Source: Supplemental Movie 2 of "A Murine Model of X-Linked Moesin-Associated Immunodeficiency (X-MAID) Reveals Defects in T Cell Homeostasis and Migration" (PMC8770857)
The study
The authors use CRISPR to make mice carrying the R171W point mutation in moesin, a protein that links cortical actin to the plasma membrane, and examine what the mutation does to immune cells.

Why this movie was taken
It is the mutant half of a pair; Supplemental Movie 1 shows wild-type cells in the same assay. CD4 single-positive thymocytes from young male X-MAID mice were placed on glass coated with ICAM-1, a ligand of the integrin LFA-1, with no chemokine described for this assay. Single panel, transmitted-light DIC, 10x objective, no fluorescent marker. The coloured lines are not a stain: they are tracks added with the ImageJ manual tracking plugin, each following one cell over time. Cells that were dead, unattached or left the field were excluded from the analysis. One frame every 30 s for 10 min (21 frames). No clock or scale bar is visible in the frames seen.

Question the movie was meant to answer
How do X-MAID thymocytes behave on an integrin ligand, in movement and in shape, over 10 min?

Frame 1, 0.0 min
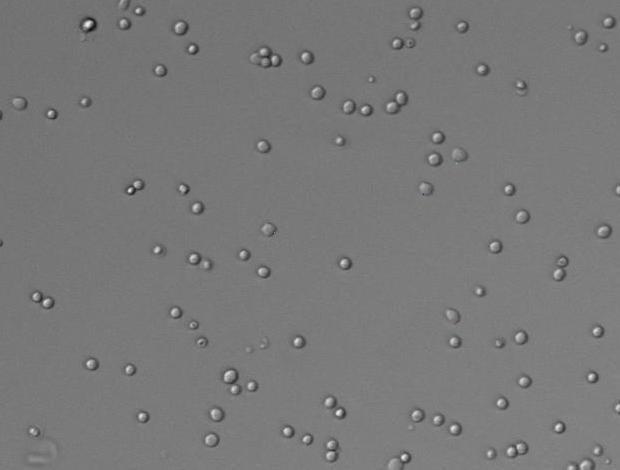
These CD4 single-positive thymocytes have nearly finished maturing and would normally crawl through the thymic medulla before leaving for the blood. On this glass their LFA-1 can bind ICAM-1; once engaged and coupled through talin to actin, it gives the cell grip to flatten, push out a leading edge and pull itself forward. Moesin works at the cortex: its FERM domain binds membrane lipids and receptor tails while its tail, once phosphorylated, holds actin filaments. In other lymphocytes this linkage stiffens the rounded cell, must loosen locally for it to polarize, and concentrates at the rear uropod. R171W lies in the FERM domain, and in a patient's lymphocytes it also came with loss of moesin mRNA and protein (PMC5845094), so too little moesin is as likely a cause of weak linkage as altered binding. The assay asks whether such cells can still adhere, polarize and migrate on integrin ligand without added chemokine. Ezrin, also present in T cells, might partly compensate.

At the start most cells are compact spheres with steep DIC relief, lying singly or in small groups, and show no obvious lamellipodium or uropod. A minority look broader and flatter, a few slightly oval, so they have probably begun spreading on ICAM-1, although naturally larger cells could look similar. A few small or very refractile bodies may be dying cells or debris. Roundness alone cannot distinguish resting cells from unattached ones, and motility cannot yet be judged.

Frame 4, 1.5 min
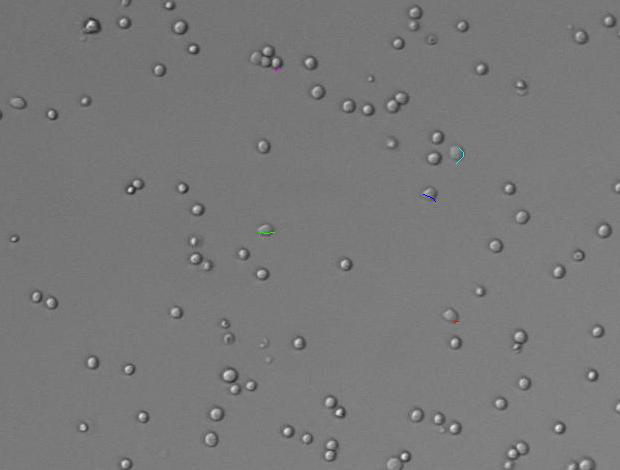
The flatter thymocytes are now remodelling their shape while barely moving, which supports the earlier guess that they had begun to spread on ICAM-1. One tracked cell goes from nearly round to a tapered triangle and another to a lens-like oval. Their bodies end less than a cell diameter from where they began, and one track bends back on itself. Actin is probably pushing out edges against LFA-1 grip without settling into one stable front and rear. Whether R171W causes this cannot be judged without the wild-type movie.

Several small cells travel farthest, up to several diameters, but they stay round and all shift toward the same side. That fits passive drift in the fluid by unattached cells, not crawling. Most compact spheres hold position in this drift, so at least weak attachment is likely, yet they show no spreading or polarity; their LFA-1 may remain largely in a low-affinity state without chemokine.

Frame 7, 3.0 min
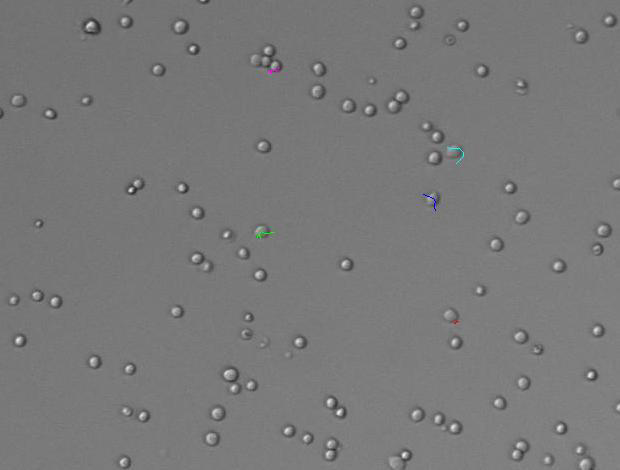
The spread thymocytes keep changing shape without going far, but not all of them are directionless. The tapered triangular cell narrows while its body moves nearly half a diameter across the drift, continuing its earlier displacement, so it is probably crawling slowly; the sharp turn is in its hand-placed track, not in its body. The lens-like cell becomes rounder, and an untracked oval cell far from it also returns to nearly round. The cell whose track bent back now broadens and shifts away from its earlier course, against the general drift, so this small displacement is probably also active rather than flow. In most of these cells actin-driven edges seem to form, retract and reappear elsewhere before one front dominates. Weak cortex-membrane coupling from R171W could contribute. Another spread cell hardly changes.

A compact, untracked cell beside the upper cluster moves farther than any of them, about two thirds of a diameter obliquely across the drift, while deforming only slightly. Rounded cells may therefore crawl too, though slow rolling on weak bonds could look similar.

The drift reading is strengthened: several small round cells again move one to several diameters toward the same side, and a granular body beside a larger sphere separates and goes with them. Most compact spheres remain in place and unpolarized, consistent with adhesion that holds without triggering spreading.

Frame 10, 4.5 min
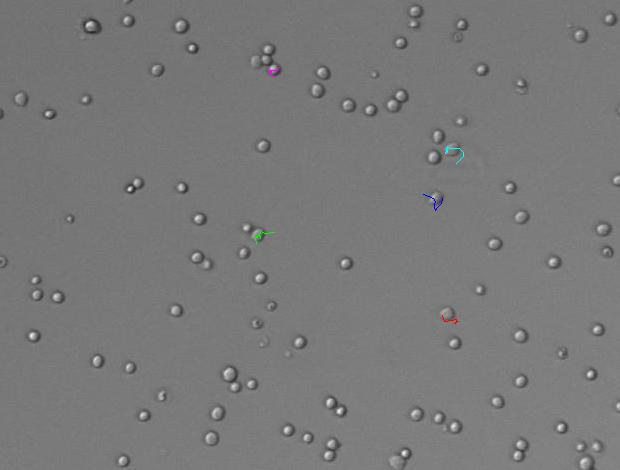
The spread thymocytes still probe the ICAM-1 surface with little migration. The broad cell that had hardly changed becomes angular, with a flattened lower edge by 4.0 min, then rounds partly again while its body shifts only a fraction of a diameter. Its hand-placed track lengthens more than that, so the line overstates its travel. The triangular cell broadens and its drawn path doubles back, but its body does not: it edges on by about a quarter of a diameter, now with the drift. Actin probably keeps building and losing edges, without a front strong enough, or a rear contracting enough, for fast crawling.

Shape change is not confined to tracked cells: one compact sphere becomes oval by 4.0 min and stays so, after a small round neighbour drifts off. It may be starting to polarize, or simply deforming on a weak attachment. An untracked spread cell also turns angular, then elongates across its earlier axis. Three untracked round cells, including the sphere left by the granular body, move about a third to half a diameter across the drift, in opposite directions. Flow would not send them both ways, so slow crawling of rounded cells is the likelier reading.

Small round cells keep drifting the same way. One slows to about half its speed as it meets a tracked cell, a contact made by flow rather than crawling.

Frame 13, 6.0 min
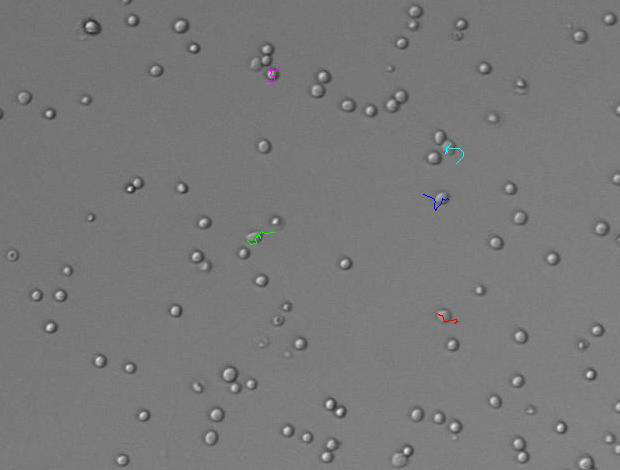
Some spread thymocytes are extending along an axis more clearly now, but this polarity still yields little travel. The formerly lens-like cell stretches into a long oval, most elongated at 6.0 min, while its body advances only a fraction of a diameter. Another tapers at 5.0 min, then shifts toward its tapered end by 5.5 min. Both move against the drift, so LFA-1 grip and actin protrusion are probably pulling them, weakly. In other work, T cells on ICAM-1 use LFA-1 to crawl upstream, although under stronger flow and with chemokine (PMC10651737). The former triangular cell shifts with the drift, so its motion is ambiguous. A fourth changes shape and edges up to its oval neighbour, which stays oval but nearly in place. The rounded tracked cell parts from its cluster, moving nearly half a diameter across the drift.

The compact cell that had been moving obliquely settles beside a stationary sphere, and other untracked round cells move up to about half a diameter across the drift.

The contact made by flow does not last: the small round cell slides past the elongating cell and comes free on its far side. Other small round cells drift one to several diameters the same way, while most compact spheres barely move, consistent with attachment without strong activation.

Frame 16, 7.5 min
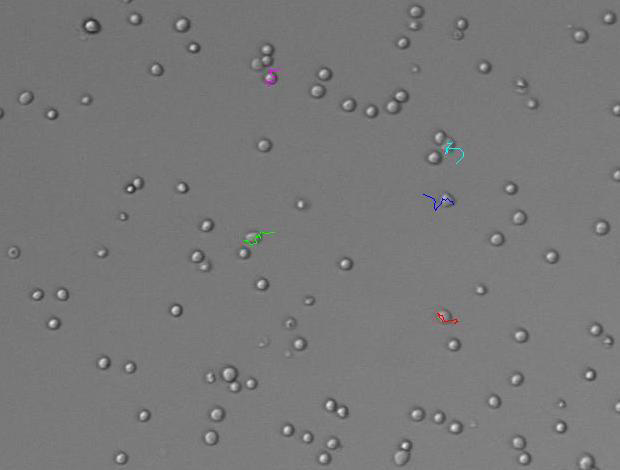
The extended thymocyte has polarity without progress. After its earlier stretch it stays oval, but over these 90 s its body hardly advances, although its hand-placed track lengthens. Holding an axis for this long is therefore not enough for travel here. Its front may lack traction, or its rear may not be contracting and releasing, and DIC cannot separate these.

The other tracked thymocytes also move little. One rounded cell moves a fraction of a diameter away from its neighbours, across the drift, so it may be crawling weakly. The former triangular cell shifts about half a diameter with the drift, which stays ambiguous. A third, pressed against its oval neighbour, edges across the drift, and the fourth scarcely moves. Among untracked cells, a broad cell beside a small sphere becomes taller and more angular while the two shift together across the drift. A compact oval cell elsewhere rounds up, so deformation remains reversible.

One full-sized round cell that had drifted in with the flow slows and stops on open glass by 6.5 min, staying round. This probably shows that ICAM-1 can still capture a cell without making it spread. The small cell that slid free travels on downstream with other round bodies, confirming that its contact was not lasting adhesion. Most compact spheres hold nearly still, attached but unpolarized.

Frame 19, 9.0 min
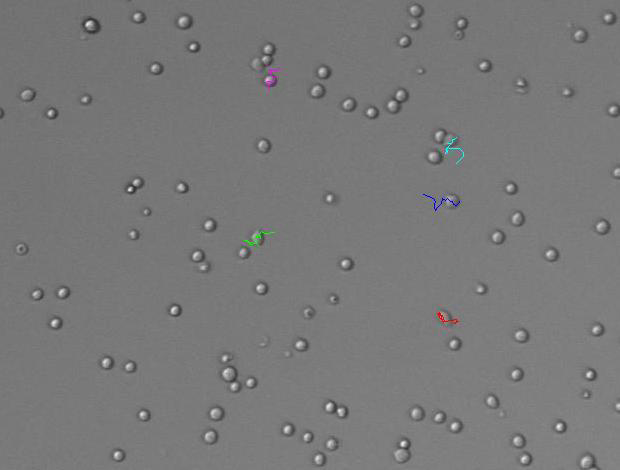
The extended thymocyte now loses its axis, so its polarity was transient. It is still a broad oval at 8.0 min, turns angular by 8.5 min and is compact and upright by 9.0 min. Its former leading end pulls in and its body shifts a fraction of a diameter back, in the drift direction. Its contact on that side probably released while actin rebuilt an edge elsewhere, but flow could have helped to push it back.

Other spread cells change shape or creep. The tall, angular cell beside a small sphere rounds up again, one tracked oval barely moves, and another broadens slightly while shifting with the drift. The cell pressed against its oval neighbour slides on around it by about a third of a diameter, using or at least keeping that contact. The rounded tracked cell edges slightly farther from its cluster across the drift, again consistent with weak crawling.

Small round cells keep drifting the same way, one sliding along a larger sphere that stays put, while the round cell that stopped out of the flow holds its place. Most compact spheres remain attached and unpolarized.

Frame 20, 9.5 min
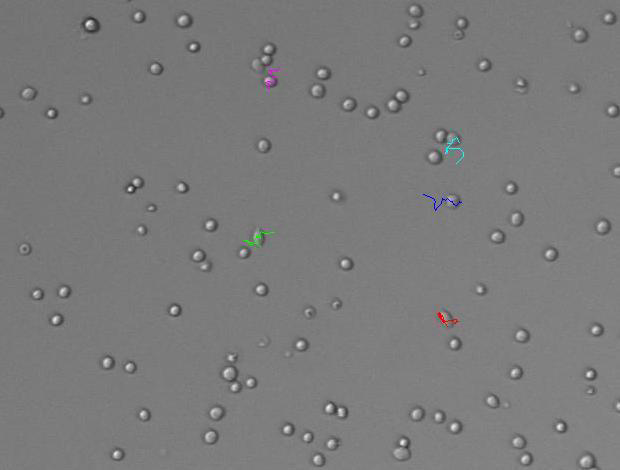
The thymocyte that had just lost its axis builds a new one. In 30 s it stretches from compact into a narrow spindle tapered at both ends, lying across its earlier direction of travel, while its body stays almost in place. This supports my 9.0 min guess that actin was rebuilding an edge elsewhere. With both ends drawn out, opposing protrusions may be pulling against each other, or one end may be a rear still stuck to ICAM-1. The untracked spread cell beside a small sphere also re-extends: tall at 7.5 min and rounded at 9.0 min, it is now a wide oval.

Such cells can therefore deform quickly and repeatedly. In the re-extending tracked cell the shortfall is in keeping one axis, but the former triangular cell and the one leaving its cluster have each kept one general direction for minutes and simply moved slowly. Poor persistence is thus only part of the limited travel. In this interval the cell beside the oval neighbour slides about a quarter of a diameter farther around it, and the other tracked cells barely move. Most spheres stay attached and round, and small round cells drift on, one still passing the same stationary larger sphere.

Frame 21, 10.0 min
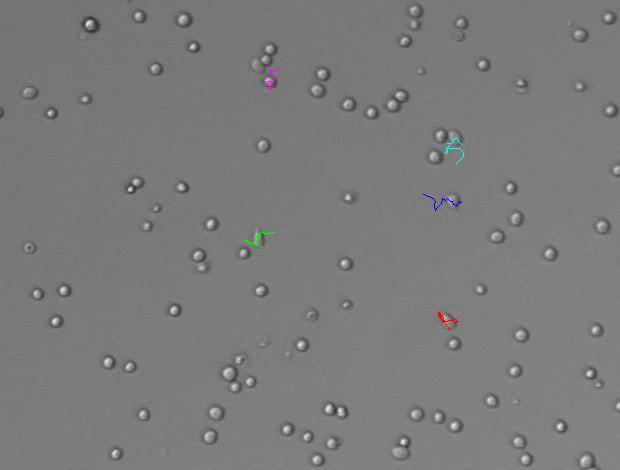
The thymocyte that had stretched into a spindle becomes less symmetrical, keeping one end narrow while the opposite end broadens into a wedge. Its body still stays almost in place. Actin may now be pushing mainly at the broad end while the narrow end trails or stays stuck to ICAM-1, but without displacement front and rear cannot be assigned. The cell lies about one diameter from where it began, close to the farthest it ever reached, so repeated shape change has gained it little ground.

Another tracked oval cell barely shifts, although its hand-placed track gains a much longer segment; the remaining tracked cells hardly move. An untracked, nearly round cell widens into an oval, so shape change continues elsewhere. Small round cells keep drifting, and one has now cleared the larger sphere it was passing.

Over 10 min, a few mutant cells adhere and deform repeatedly, some round and spread cells creep one to two diameters, and most remain round and nearly in place. In the paired wild-type movie four of the five tracked cells end about seven to twelve diameters from their starts. Mutant cells therefore travel far less in this pair, which fits a defect in productive crawling, although one hand-tracked movie per genotype cannot prove that R171W causes it.

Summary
These CD4 thymocytes can grip ICAM-1 through LFA-1. To crawl, a cell must turn that grip into one lasting actin-driven front and a contracting, releasing rear. Moesin normally ties cortical actin to the membrane. R171W alters its membrane-binding domain and, in a patient's lymphocytes, came with loss of the protein (PMC5845094).

At 0 min most cells were compact spheres and a minority were broader and flatter. By 1.5 min some flatter cells became triangular or lens-shaped. From 3.0 to 4.5 min they built and lost edges. At 6.0 min one was a long oval that had stretched against the drift, but it had collapsed by 9.0 min, then re-extended across its earlier axis at 9.5–10.0 min, ending about one diameter from its start. The former triangular cell and the cell leaving its cluster moved slowly but fairly steadily, each ending about two diameters away. Small, probably unattached cells drifted one way throughout. One drifting full-sized cell stopped on the glass by 6.5 min and stayed round. Most spheres stayed attached and unpolarized.

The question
On ICAM-1, a few mutant cells deform within 30 s to a few minutes and none travels far by crawling: the five tracked cells end roughly half to two diameters from their starts. About two thirds of the attached cells followed throughout end within half a diameter, and most stay round. Shape change is clearest at 3.0, 6.0 and 9.0–10.0 min, and limited travel is clearest from comparing 0.0 with 10.0 min.

The wild-type movie differs clearly. Four of its five tracked cells end about seven to twelve diameters away and the fifth about one and a half; about half of all 3-min wild-type steps exceed half a diameter, against roughly a fifth here, even counting drifters. No shared drift was found there. Since those cells crawl with no chemokine described, its absence alone does not explain the mutant behaviour. The descriptive question is thus answered: adhesion holds, shape change continues, productive crawling is low. The cause is not settled: one movie per genotype, hand-picked tracks that can misstate travel, drift only in the mutant field, and DIC at 10x that cannot show adhesion sites. Mature mouse T cells lacking both ezrin and moesin bound ICAM-1 and formed uropods normally (PMC3585410), so moesin loss need not impair the grip or polarity themselves.

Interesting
1. Some untracked round cells also move. The sphere left behind by its granular neighbour travels about one and a half diameters, mainly across the drift, between 0 and 10.0 min. At least three others go one and a half to two diameters the opposite way across it, and two move nearly a diameter upstream. Simple drift cannot explain motion upstream or both ways across the flow, so rounded cells may crawl with protrusions too fine to see. The movement is fairly certain; crawling is a guess. Higher magnification, interference reflection imaging and LFA-1 blockade could test it.

2. One cell repeatedly re-polarizes without progress (6.0, 9.0–10.0 min). Its front may be unstable, or its rear may fail to release. The shape cycle is clear, its cause unknown. Imaging F-actin, myosin and moesin together, with wild-type moesin re-expressed, could separate these.

3. Responsiveness is uneven: the most deforming cells already looked broad at 0 min, while most spheres never spread. This may reflect maturation stage or LFA-1 affinity. In wild-type thymus, ezrin falls and moesin rises as thymocytes mature (PMC2929185), so how far ezrin can compensate may also vary with age. The split is moderately certain, its source speculative. Maturation markers such as CD69 and CD62L, and added chemokine or manganese to activate LFA-1, could test it in both genotypes.

